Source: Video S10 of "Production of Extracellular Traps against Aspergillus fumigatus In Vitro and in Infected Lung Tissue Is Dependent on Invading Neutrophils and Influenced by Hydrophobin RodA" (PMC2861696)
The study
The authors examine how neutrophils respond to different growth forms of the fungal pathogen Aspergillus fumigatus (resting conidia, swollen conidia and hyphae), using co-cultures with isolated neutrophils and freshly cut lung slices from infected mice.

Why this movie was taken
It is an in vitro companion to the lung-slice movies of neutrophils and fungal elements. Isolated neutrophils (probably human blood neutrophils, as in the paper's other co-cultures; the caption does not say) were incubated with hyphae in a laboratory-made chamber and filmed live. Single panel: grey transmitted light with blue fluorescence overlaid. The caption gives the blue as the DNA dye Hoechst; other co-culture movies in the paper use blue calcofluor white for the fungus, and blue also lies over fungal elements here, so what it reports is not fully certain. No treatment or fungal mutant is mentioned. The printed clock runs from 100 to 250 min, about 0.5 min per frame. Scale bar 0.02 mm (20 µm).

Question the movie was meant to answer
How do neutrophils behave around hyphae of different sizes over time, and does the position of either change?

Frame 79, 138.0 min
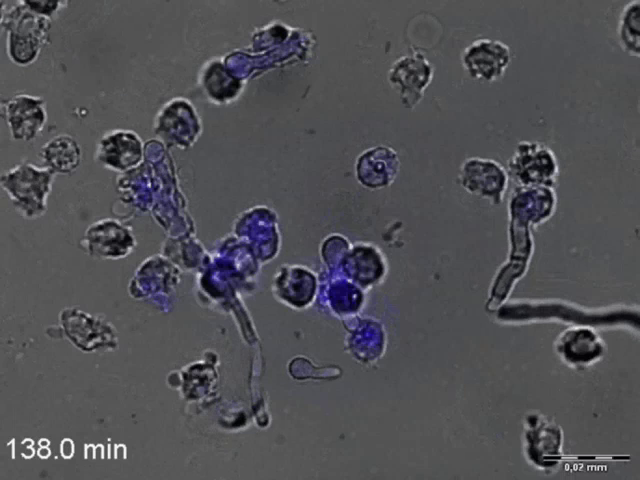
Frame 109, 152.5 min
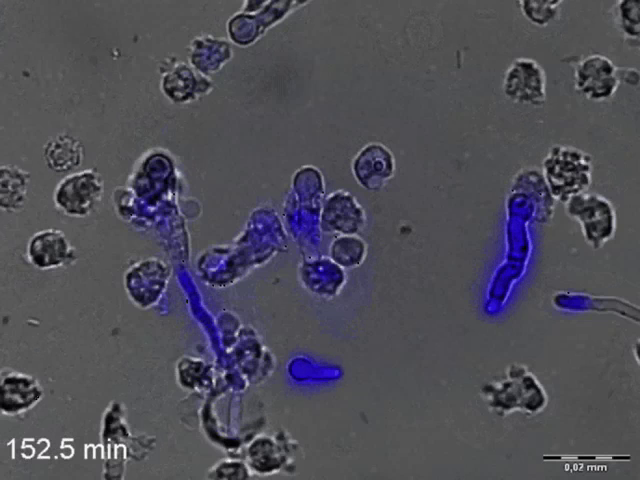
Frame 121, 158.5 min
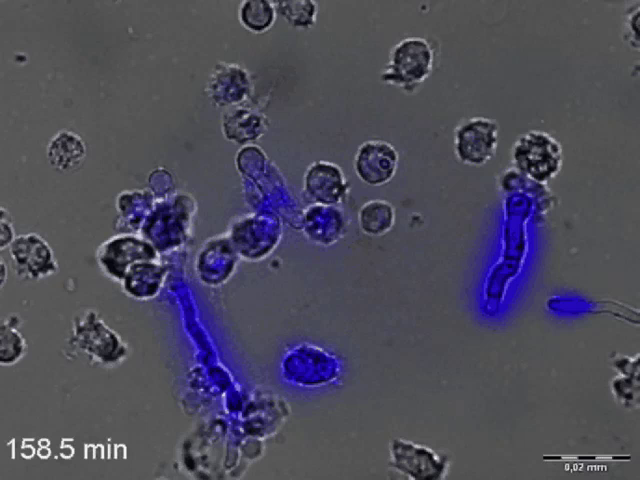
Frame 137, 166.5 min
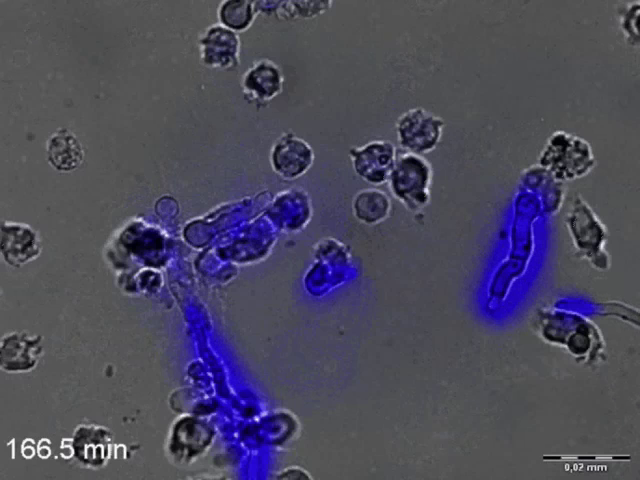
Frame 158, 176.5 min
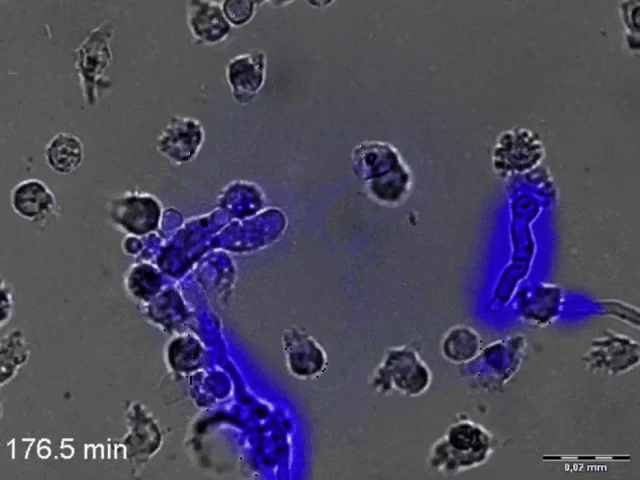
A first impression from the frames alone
Separate fungal elements light up within about 15 min of one another, without needing stable neutrophil contact. Seen: all bare fungal elements are dim for over 40 min. The germling then brightens at about 142-148.5 min, the 30-µm hypha more slowly, the middle of the 70-µm hypha by 151 min, the long hypha's tip by 152.5 min and the 70-µm distal part after about 155 min. The germling starts before its first brief neutrophil visit near 145 min, so direct attack on it is not required. Neutrophils do not brighten in parallel. Inference: a shared cause, such as a diffusible neutrophil product, accumulated light and dye damage, or a medium change, may make compartments permeable at slightly different times. Only fungus inside the illuminated area can be scored, so light damage is a serious rival.

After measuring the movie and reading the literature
Four mould pieces light up minutes apart
In one movie, four of six pieces of mould in view filled with blue fluorescence within about 16 minutes of one another after staying dim for more than 40 minutes; they were probably dying, but the movie cannot tell whether the microscope's light, the dye or the white blood cells caused it.

The tests that would decide the cause are missing: fungus without neutrophils, a field kept dark, and a viability dye. What follows is one movie.

What is seen. Six fungal elements are in view long enough to judge, and four brighten. A germling starts at about 141 min, a 30-µm hypha within about two minutes, then the middle of a 70-µm hypha, the tip of a long hypha, and the distal 70-µm part at about 156-157 min. The long tip was out of focus, so it is dated only to 142.5-152.5 min. A central hypha covered by neutrophils and a hypha at the top edge stay dim by eye, as does the long hypha behind its tip. Blank background is nearly flat, so this is not a camera setting. Blue fills compartments and ends fairly sharply, which fits sealed septa round dead or leaky compartments; death itself is inferred. The germling, the only element whose tip was measured, did not lengthen beforehand.

What was wrong. The germling had a neutrophil over its tip at about 108.5 min and another within about 1 µm as it began to brighten. The 30-µm hypha carried cells on its conidial end, and the 70-µm middle part was leaving a cluster. No element is shown to be free of contact; two lacked stable contact in the frames viewed.

Cause, untested. Fluorescence is strongest centrally, and onset tends to be earlier nearer the centre. Cumulative light with a damage threshold is known in yeasts. I give light and dye 45%. Against this, the trend rests on four elements, two rank orders are reversed, the most central hypha stays dim, and the germling was already not growing at the first frame. Neutrophil contact (25%) fits three of four elements, but the germling's far end rose as early as the end nearest the cell. A diffusible product (15%) has no direct support here.

In print. The paper uses this movie for transport of hyphae only; Figure 3 shows other movies. Video S1 and S2 have pre-stained fungus and cannot test the claim. Granulocyte killing of hyphae compartment by compartment within two hours is known. What remains new is a loosely clustered timing in one field, with no control.

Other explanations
1. Neutrophil contact or near-contact, about 25%. For: cells at or near 3 of 4 elements at onset (germling, 30-µm, 70-µm). Against: the germling's conidial end rises as early as the tube end nearest the cell; the heavily covered central hypha does not fill, unless it was killed before frame 1.
2. Diffusible neutrophil product, about 15%. For: separate elements change within 16 min; neutrophil vesicles can enter hyphae. Against: no release event or front seen; the published effect is over 10-20 h.
3. Change of staining in living fungus (loss of efflux, medium or temperature shift), about 8%. Against: staggered onset, two elements and one subapical stretch unlit, flat blank field.
4. Gain or compression artefact, under 2%. Focus does distort the long tip's timing.
The remainder is unassigned; combined causes are plausible.

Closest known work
Nearest opened: PMC5960683 (passages): human granulocytes kill A. fumigatus hyphae within 2 h, scored per compartment by mitochondrial shape or loss of GFP. Same: fungus, cells, time scale, compartments. Left as new: only that four separate elements gain blue signal within about 16 min in one movie, with cause unknown.
PMC6078979 (passages): azoles arrest growth, then compartments die in succession; no neutrophils.
PMC7157820 (passages): neutrophil vesicles enter hyphae and arrest extension; 10-20 h.
PMC7718758 (passages): cumulative light dose with a threshold in yeasts; no Hoechst.
PMC9200671 (passages): review of light harm in fungi.
Abstracts only: PMC5519613, PMC5345055, PMC5745230 (septal sealing); PMC11468280 (Hoechst toxicity).

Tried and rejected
Global gain/exposure step: rejected. Plateau height as dye load: rejected, display saturates. My earlier use of the central hypha's fall from 68 to 4.5 is withdrawn: the box was fixed and the hypha was carried out of it; 'stays dim' is by eye. Fixed boxes on resident cells are likewise confounded by movement. Automatic neutrophil-germling gap failed, as specks gave false zeros. Automatic 30-µm tip tracking failed. The blue mass at the top edge in frames 286-308 is not an unexposed control, since it may contain a hypha filmed earlier, and it is also a blue signal my light account does not explain cleanly. S1 red rise rejected as leakage because of NET glow. The '2-D phagocytosis' paper was searched for and not found.

